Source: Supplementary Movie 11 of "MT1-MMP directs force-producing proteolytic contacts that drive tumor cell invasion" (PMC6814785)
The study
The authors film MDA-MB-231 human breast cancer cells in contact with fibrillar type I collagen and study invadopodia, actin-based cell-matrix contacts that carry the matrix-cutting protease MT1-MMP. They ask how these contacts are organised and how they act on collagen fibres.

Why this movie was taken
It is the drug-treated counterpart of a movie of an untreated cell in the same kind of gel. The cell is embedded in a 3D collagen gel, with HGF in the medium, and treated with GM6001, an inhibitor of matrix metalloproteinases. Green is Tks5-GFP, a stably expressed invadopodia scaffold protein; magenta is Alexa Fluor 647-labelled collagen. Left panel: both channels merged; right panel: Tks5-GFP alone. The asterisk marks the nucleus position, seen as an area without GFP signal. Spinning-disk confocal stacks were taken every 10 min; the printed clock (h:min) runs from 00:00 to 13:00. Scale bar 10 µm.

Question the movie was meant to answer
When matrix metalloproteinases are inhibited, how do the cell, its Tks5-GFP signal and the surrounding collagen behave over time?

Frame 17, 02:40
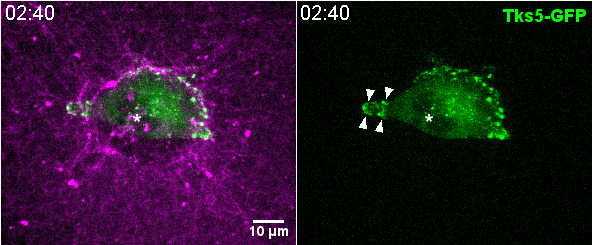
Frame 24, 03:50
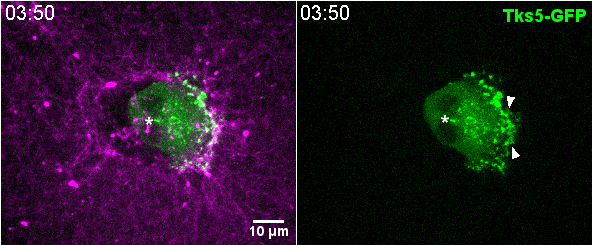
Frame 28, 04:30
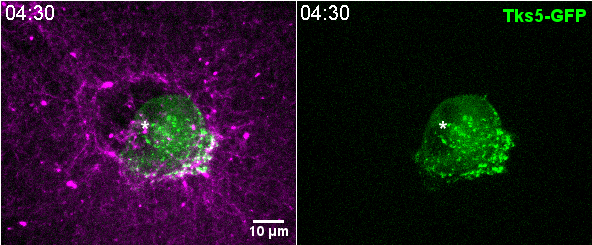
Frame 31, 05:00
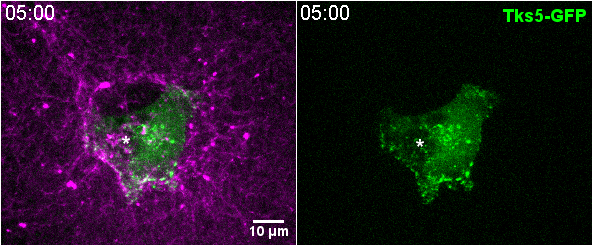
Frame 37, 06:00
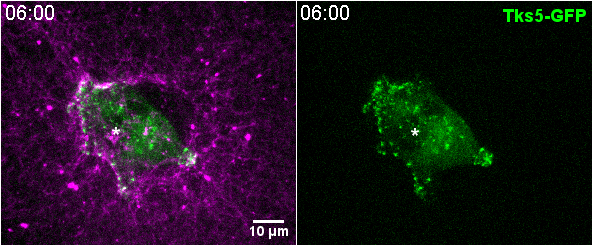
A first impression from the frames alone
Tks5 fuses into one very bright, compact plaque at edges that are failing, then disappears. Seen: at least three times, separate Tks5 dots at a withdrawing edge are replaced by one dense, smooth-sided patch (crescent at 02:50, plaque at 04:40, small triangle at 06:10). The patch is among the brightest Tks5 signals in the cell, and the edge is smooth and Tks5-poor within about 10-20 min. A weaker bright rim also marks the freshly rounded rear at 03:40. Known: Tks5 binds phosphoinositide-rich membrane, and retraction can fold membrane and gather adhesions. Inference: condensation may be a distinct disassembly stage, in which contacts slide together under contraction, membrane crumples, or Tks5 is collected for uptake. It would then mark the end of a protrusion. Simple geometric crowding as the edge narrows is the main alternative.

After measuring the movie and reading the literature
Invadopodia scaffold bunches up at collapsing cell edges
In three events in one drug-treated cancer cell in a collagen gel, separate dots of the invadopodia protein Tks5 became one bright compact patch as an edge pulled back and were nearly gone from that edge ten minutes later; why they bunch up was not tested.

What could not be tested comes first: there is one treated cell, one frame every ten minutes, and no membrane, actin or myosin signal. The cause of what follows is inferred.

The cell, with its matrix proteases blocked, sits in a collagen pocket and repeatedly pushes out short protrusions that fail. Tks5 normally lies in separate dots. In 3 of 3 events named by the first reader (frames 18, 29, 38), dots at a withdrawing edge are replaced by one solid patch of 12, 34 and 5 µm², and ten minutes later that edge is nearly free of Tks5. A fainter rim appears at frame 23.

Gathering is the best reading. In all three the edge had already come in 5-9 pixels before the patch was seen. Tks5 above cytosol, summed over the crossed strip plus the patch, stayed level once (38,962 to 38,632) and fell twice (24,058 to 14,348; 17,256 to 6,138). The dots already present could account for the measured brightness. Several measurements weaken this. About a third of patch pixels are saturated; at frame 29 the margin is thin, so a gain there is possible; the rim at 23 rose slightly; and the two falls mean material was lost or hidden as well as gathered. Collagen under the patch was clearly lower than under the earlier dots in only one case (frame 38).

As a sign of failure the patch is weak. An automatic detector found 15 compact patches: 7 were followed by clear retraction, against 26% of edge positions with similar Tks5 (p=0.052; by mean displacement p=0.13; patches not independent). The 8 patches from frame 41 on were not. A patch was near 14 of 80 retractions and before 1 of 64 extensions. So the claim of a distinct stage ending a protrusion is not established.

Of four other movies opened, none shows a clear repeat. The untreated 3D cell has one possible case, at its rear in frame 10; its main bright structures are rings. The 2D movies offered no such collapse in the frames viewed.

The paper says Tks5-rich protrusions quickly regress under the drug; Fig. 8b omits these patches. The nearest paper opened, PMC6863396, shows membrane and caveolae gathering at retracting rears in 3D. What is left as new is Tks5 doing something similar in three events in one cell. Imaging every 10-30 s with a neutral membrane marker, unsaturated summed stacks and more cells would decide whether this is a stage or crowding.

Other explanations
1. A distinct, regulated disassembly stage (about 12%). For: dots become one solid body and Tks5 leaves the edge within 10 min, 3 of 3. Against: no measured net gain, already-moving edges, a patch near only 14 of 80 retractions, 8 of 15 patches without clear retraction after them. Not excluded: 10-min sampling could miss short patches.
2. Membrane crumpling or folding that would raise any membrane label (about 25% as a contributor; overlaps with gathering). For: membrane accumulates at retracting rears in 3D (PMC6863396). Untested: no neutral marker.
3. Saturation and projection overlap making dots look fused (about 15% as the sole cause, likely a contributor). For: 27-35% saturated. Against: solidity 0.84-0.89 at frames 18, 29 and 38, and collagen overlap drops at frame 38.
4. Uptake into vesicles (about 3%). No inward-moving bright body in the next frame, but 10-min sampling could miss it. No dynamin test.
5. New recruitment of Tks5 (about 5%). No rise in 3 of 3; small rise in the rim at 23; saturation could hide a gain, most plausibly at 29.

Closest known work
Nearest: PMC6863396 (opened, passages): in 3D matrix, membrane accumulates and caveolae gather at the low-tension retracting rear. Same: membrane-associated material gathers on retraction. Different: caveolin/cavin, untreated fast-moving cells, causal tests. What is left as new is only that Tks5 does this at failed protrusions, 3 events in 1 cell.
PMC6814785 (opened): same movie; regression of Tks5-rich protrusions, not plaques.
PMC4643399 (opened, passages): paxillin adhesions retract away from 3D collagen when coupling is poor; no merging plaque in the passages read.
PMC10006204 (opened, passages): in melanoma invadopodia disassembly, Pyk2 and cortactin but not Tks5 often relocate to nearby nascent adhesions; no edge plaque in the passages read.
PMC7480108 (opened, passages): same cells and Tks5; assembly and polarity only in the passages read.
Eight searches returned no title or opening describing Tks5 plaques at collapsing edges.

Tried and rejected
- General marker of failing edges: not supported. A patch near 14 of 80 retractions; 8 of 15 patches not followed by clear retraction; Tks5-matched control p=0.052 and p=0.13.
- Equal occurrence before extension: 1 of 64 extensions.
- New recruitment: no rise in 3 of 3, slight rise in the rim at 23.
- Patches appear only when much Tks5 is swept up: 9 of 10 retractions with swept excess above 10,000 had a patch against 5 of 70 others (my tally of), but this is circular, since the patch counts in the excess. One such retraction (frame 31) had none.
- Whole-frame brightness jump: cell means change by only a few grey levels across each event.
- Bottom tail bright spot at frame 39 looks similar, but the tail persists.
- The first plaque accounting crashed at frame 38 and was redone with a lower threshold.
- The Movie 10 detector used other thresholds and flagged mainly ring segments; not a like-for-like count.

